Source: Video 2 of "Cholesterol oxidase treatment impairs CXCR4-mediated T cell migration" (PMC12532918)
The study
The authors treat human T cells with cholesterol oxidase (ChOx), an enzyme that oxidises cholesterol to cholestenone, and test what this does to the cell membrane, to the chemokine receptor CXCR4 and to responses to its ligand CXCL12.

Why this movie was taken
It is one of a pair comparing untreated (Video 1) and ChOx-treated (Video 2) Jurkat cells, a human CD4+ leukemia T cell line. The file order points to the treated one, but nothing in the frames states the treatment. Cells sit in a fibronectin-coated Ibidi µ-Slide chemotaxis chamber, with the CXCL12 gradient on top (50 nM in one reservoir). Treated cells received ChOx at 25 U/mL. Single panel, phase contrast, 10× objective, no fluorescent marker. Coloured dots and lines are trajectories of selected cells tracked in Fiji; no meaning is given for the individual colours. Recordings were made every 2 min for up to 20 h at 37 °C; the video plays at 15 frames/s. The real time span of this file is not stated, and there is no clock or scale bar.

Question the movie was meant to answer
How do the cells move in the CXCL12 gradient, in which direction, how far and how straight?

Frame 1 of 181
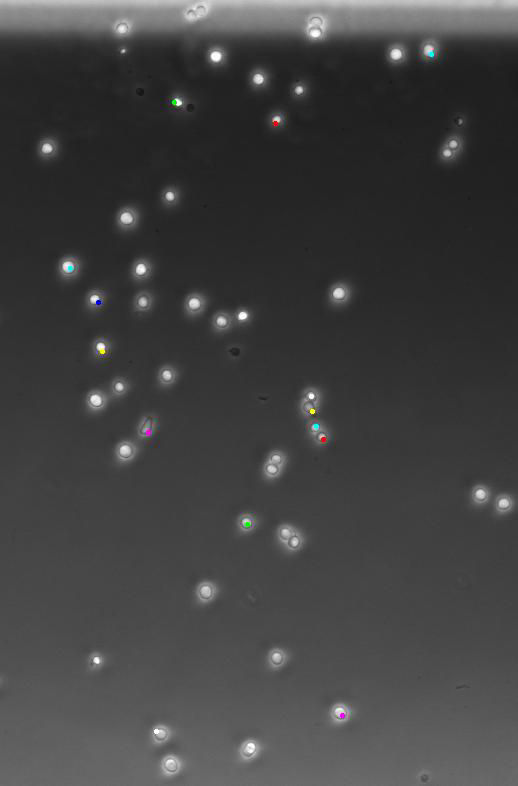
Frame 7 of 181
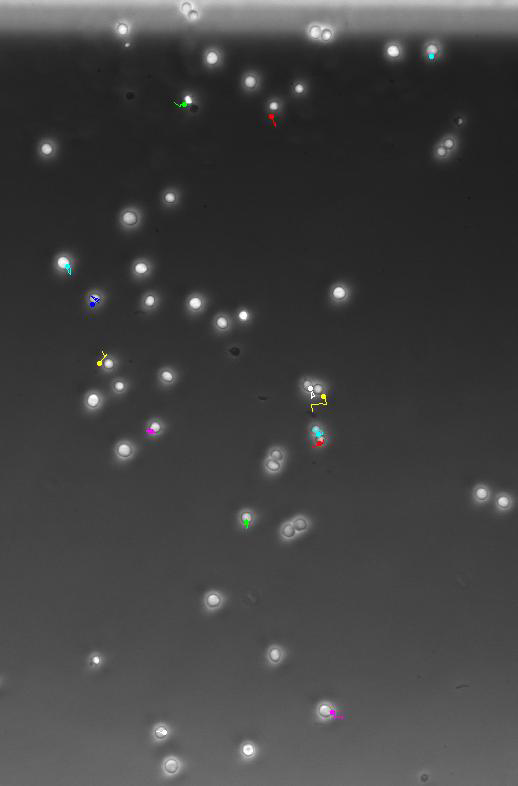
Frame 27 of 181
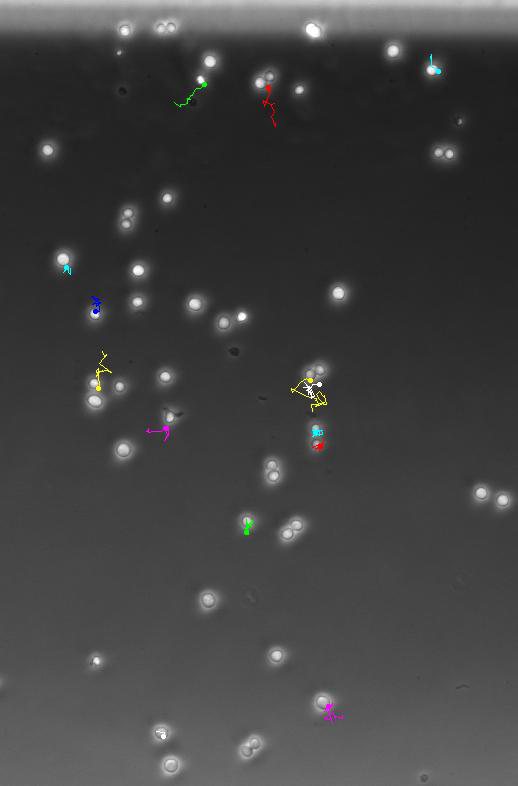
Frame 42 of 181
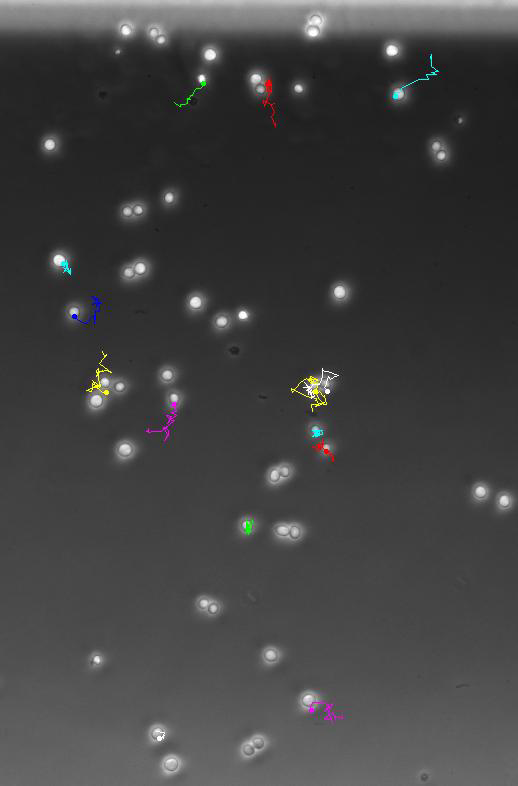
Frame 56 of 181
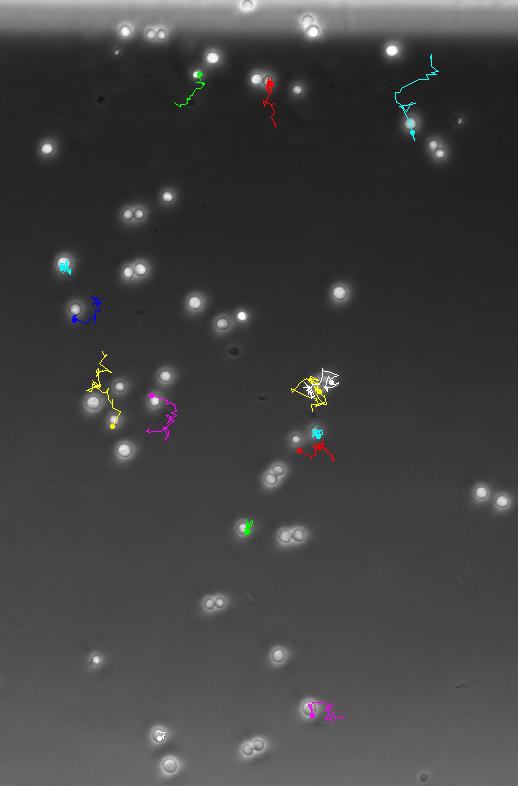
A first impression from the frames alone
Several cells make excursions of a few diameters and come back close to their own starting place. The near-source cell goes roughly three to four diameters down-gradient by about frame 57, and by frame 128 is back within about one diameter of where it began. The initially elongated cell climbs to touch a neighbour, then descends and ends within about a diameter of its origin. The late mid-field climber retraces earlier ground, and a left-hand cell loops back sideways. An unbiased walk can return by chance, but repeated returns after long excursions could mean confinement: residual adhesive contacts, a thin tether unresolved at 10x, or a preferred patch of fibronectin or deposited matrix. Folded tracks would then reflect home-range behaviour rather than only lost gradient sensing. The returns are visible; confinement is a guess.

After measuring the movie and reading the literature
A few treated T cells return; tethering unproven
In a movie that is probably of cholesterol oxidase-treated T cells, 2 of 12 tracked cells wander several cell widths and end near their start, which aimless walking also gives fairly often; a tight tether is excluded, but a loose hold could not be told apart from chance.

First, what could not be settled: no tether could be imaged, there is no replicate or no-chemokine movie, and with 12 tracked cells a loose hold cannot be told from chance.

Returns exist, in 2 of 12 image-corrected tracks. The near-source cell goes about 75 px down the gradient, some seven bright-core widths, and is back within 9 px by frame 128. The left yellow cell goes 79 px and ends 18 px away, partly within a cluster. The elongated cell (40 px out, 17 px at the end) and the blue cell (32, then 12) just miss the criterion, and the mid-field climber ends 31 px from its start. Drift of at most about 3 px does not explain this.

Chance gives 0.73 such returns in 12, so 2 is not unusual (P 0.155). The count depends on tracking: 3 of 12 on overlay tracks (P about 0.04), 1 of 12 when these are thinned (P 0.48). Mean squared displacement is still rising at the longest lag, and cells away from their start show no significant pull back (P 0.36 on image tracks, 0.099 on overlay tracks). Several measures nevertheless lean toward compact motion: radius of gyration P 0.039, net over maximum distance P 0.045, MSD ratio P 0.069, exponent P 0.03-0.065. They are related and uncorrected.

I then asked what the tests could have found. A tether of 10-18 px radius in all cells would be detected at least 99% of the time, and is excluded. A 25 px hold is disfavoured by homing (P 0.018) but not by the MSD ratio (P 0.13). A 35 px hold fits, and power against it is only 33-41%.

The untreated movie has 0 of 9 returns, but those cells climb 84 px on average. With mean drift removed it has 1 of 9. So the difference largely reflects directed movement, not a tether.

The near-source cell is seen to divide at frames 159-160, a possible but untested reason for its final pause.

The paper states that ChOx-treated cells fail to sense CXCL12, and Fig. 3a plots the compact folded tracks; it does not analyse returns. Footprint attraction with subdiffusion is known in other cells (PMC8257581).

Seen: two returns, rising spread, one division. Inferred: undirected wandering as the best account (about 65%), lost gradient sensing as its cause, and treatment identity. Untested: adhesion, patch or trail. What is new here is small.

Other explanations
1. Loose hold: excess adhesion, preferred patch or attraction to own trail (about 27%). For: the low-spread measures above; an intended radius of 35 px fits the observed homing (P 0.15) and MSD ratio (P 0.53); power against it is only 33-41%. Radius 25 px is disfavoured by homing (P 0.018) but not by MSD ratio (P 0.13). The paper reports more active beta1-integrin. Against: no significant homing; a 35 px hold is about as wide as the ground explored, so nearly the same as no hold over this recording.
2. Tight tether or home range, radius up to 18 px, in all cells (about 3%). Excluded as a population property; a single tethered cell is not excluded.
3. Drift, tracking or overlay error makes the returns (about 5%). It changes the count (1 to 3 of 12), but the near-source return is visible in the cell itself.
Contributor, not an alternative: cluster contact during the left yellow return, seen, not measured.

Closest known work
Nearest on the movie: PMC12532918 (opened): same tracks, undirected and less motile; return not tested.
Nearest on the idea: PMC8257581 (opened passages): cells attracted by their own footprints, with oscillation and 2D MSD ~ t^(2/3). Same: compact tracks, sublinear exponent (0.65 here). Differs: MDCK cells in the passages read, shown with conditioned substrates; here the exponent is barely below a finite-sample null.
PMC9315926 (opened passages): same group and chamber, sphingomyelinase-treated cells lose direction and straightness.
PMC7231302 (opened passages): Jurkat in CXCL12 on fibronectin; high fibronectin reduces directedness but raises persistence, opposite to folding.
PMC6324209 (opened passages): sub- and superdiffusive cells in 2D and 3D.
Left as new: only the return count and the untethered-versus-loose-hold test on this movie, without a positive result.

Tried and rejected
First linker stuck on dense trace areas, replaced by one with fixed ends, which still skips parts of the control's red and yellow tracks; control dot-to-cell distances reach 44 px. Checks gave no output and were redone. Drift and repeated frames rejected. My earlier verdict that confinement was unsupported was too strong: the power test shows it holds only for radii up to 18 px. My earlier use of the untreated contrast was also too strong: it mostly goes when mean drift is removed. No micrometres or minutes: scale and interval of this file are unstated. Untracked cells: 17 of 30 bright ones have a cell within 8 px of their place at the end here, 16 of 36 untreated; identity not followed, so not evidence of confinement.

